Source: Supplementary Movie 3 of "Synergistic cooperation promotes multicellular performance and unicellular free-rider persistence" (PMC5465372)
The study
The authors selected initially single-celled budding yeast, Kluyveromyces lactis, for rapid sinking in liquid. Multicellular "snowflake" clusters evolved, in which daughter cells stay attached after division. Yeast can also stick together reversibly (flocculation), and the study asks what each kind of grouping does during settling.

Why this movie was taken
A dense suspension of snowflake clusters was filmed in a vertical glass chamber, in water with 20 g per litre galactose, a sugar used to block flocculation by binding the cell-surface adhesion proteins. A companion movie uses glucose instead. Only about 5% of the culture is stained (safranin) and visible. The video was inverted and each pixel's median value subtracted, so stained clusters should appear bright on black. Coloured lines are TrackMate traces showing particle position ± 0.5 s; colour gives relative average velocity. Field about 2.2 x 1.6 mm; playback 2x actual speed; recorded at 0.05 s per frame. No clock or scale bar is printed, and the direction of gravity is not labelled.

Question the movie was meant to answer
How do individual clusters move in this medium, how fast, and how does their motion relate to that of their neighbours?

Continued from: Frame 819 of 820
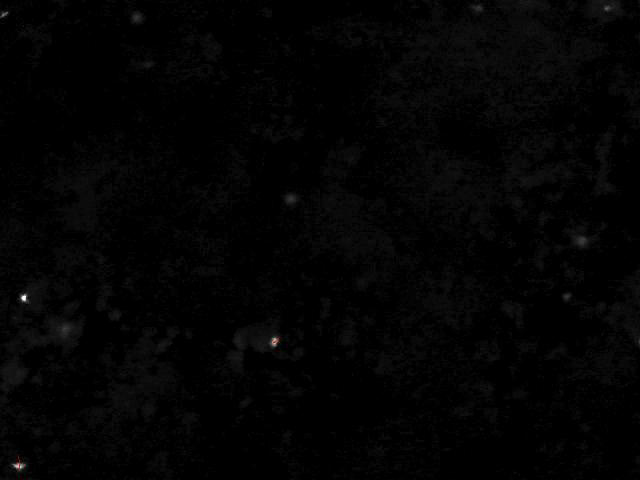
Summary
In each snowflake cluster, mothers and daughters stay joined, so it sinks as one body while nearby motion raises or lowers its speed. Over about 41 s, most stained clusters descended at 0.05 to 0.4 mm/s, in streams that shifted within seconds. In the first 2 s, the fastest pair fell at 0.5 mm/s beside a patch of haze, probably unstained yeast, moving with it. At 10 to 12 s, large clusters fell past small ones that hovered or rose. At 13 to 25 s, a large, bright cluster slowed from 0.15 to 0.03 mm/s while others passed it. A small body rose at 18 to 20 s, then sank by 25 s. A triangle of three clusters fell and turned as one piece at 31 to 37 s, and a stream near 0.5 mm/s formed at the end. Displaced water may drive much of this, but the water was not marked.

One correction: frame 1 nearly matches frame 819, with clusters one step further along their paths. It is probably the movie's last frame, so it does not show the starting state.

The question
Largely answered. Individual clusters mostly sink at their own changing speeds, from near zero to about 0.5 mm/s, and some rise. Brightness, a rough guide to size, predicts speed only weakly. Vertical speeds are alike mainly within about 0.2 mm, and the faint unstained yeast around a cluster tends to move as it does, especially sideways. Stained neighbours usually slide apart or past one another (frames 225 to 243, 331 to 359, 463 to 495, 807 to 819), which fits individual settling coupled by flow. The triangle (627 to 729) is probably linked, and the large snowflake with its companion (199 to 261) and the fast opening pair (3 to 39) could be, so some grouping may persist. In the companion glucose movie, assuming the same frame interval, bright clusters fall about three times faster (median about 0.65 against 0.2 mm/s), none of those tracked rise, and large yeast masses are common. That fits galactose greatly reducing flocculation, but unstained yeast and unknown depth prevent proof that it blocks it fully. Trace colour seems to follow track order more than speed, so displacements are the safer measure.

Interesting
1. The braked cluster stayed slow for over 20 s despite its brightness and apparent size (frames 331 to 819). Unstained yeast around it was also mostly slow, about 0.03 to 0.1 mm/s, with similar sideways drift, so a slow region explains much of this; wall drag, low density or unstained partners could add to it. Imaging through depth with tracer beads, then measuring the cluster's density, would separate these.

2. Small bodies hovered or rose while larger clusters sank (243, 409, 495). If currents carry small groups upward, they could change which sizes selection for sinking retains. I am fairly sure of the rising, but less sure that settling drives it: faint yeast around two well-followed risers mostly sank, so the upward flow must be narrow or at another depth, and heating is possible. Compare a yeast-free chamber with beads, several yeast concentrations and sizes recovered after settling.

3. The triangle turned by 25 to 30 degrees with its sides nearly constant (627 to 729), and faint haze between its members fell with them. Residual adhesion or entangled branches fit this better than shared flow. Confidence in linkage is moderate. Staining all cells, varying galactose, deleting adhesin genes or applying gentle shear would test this.

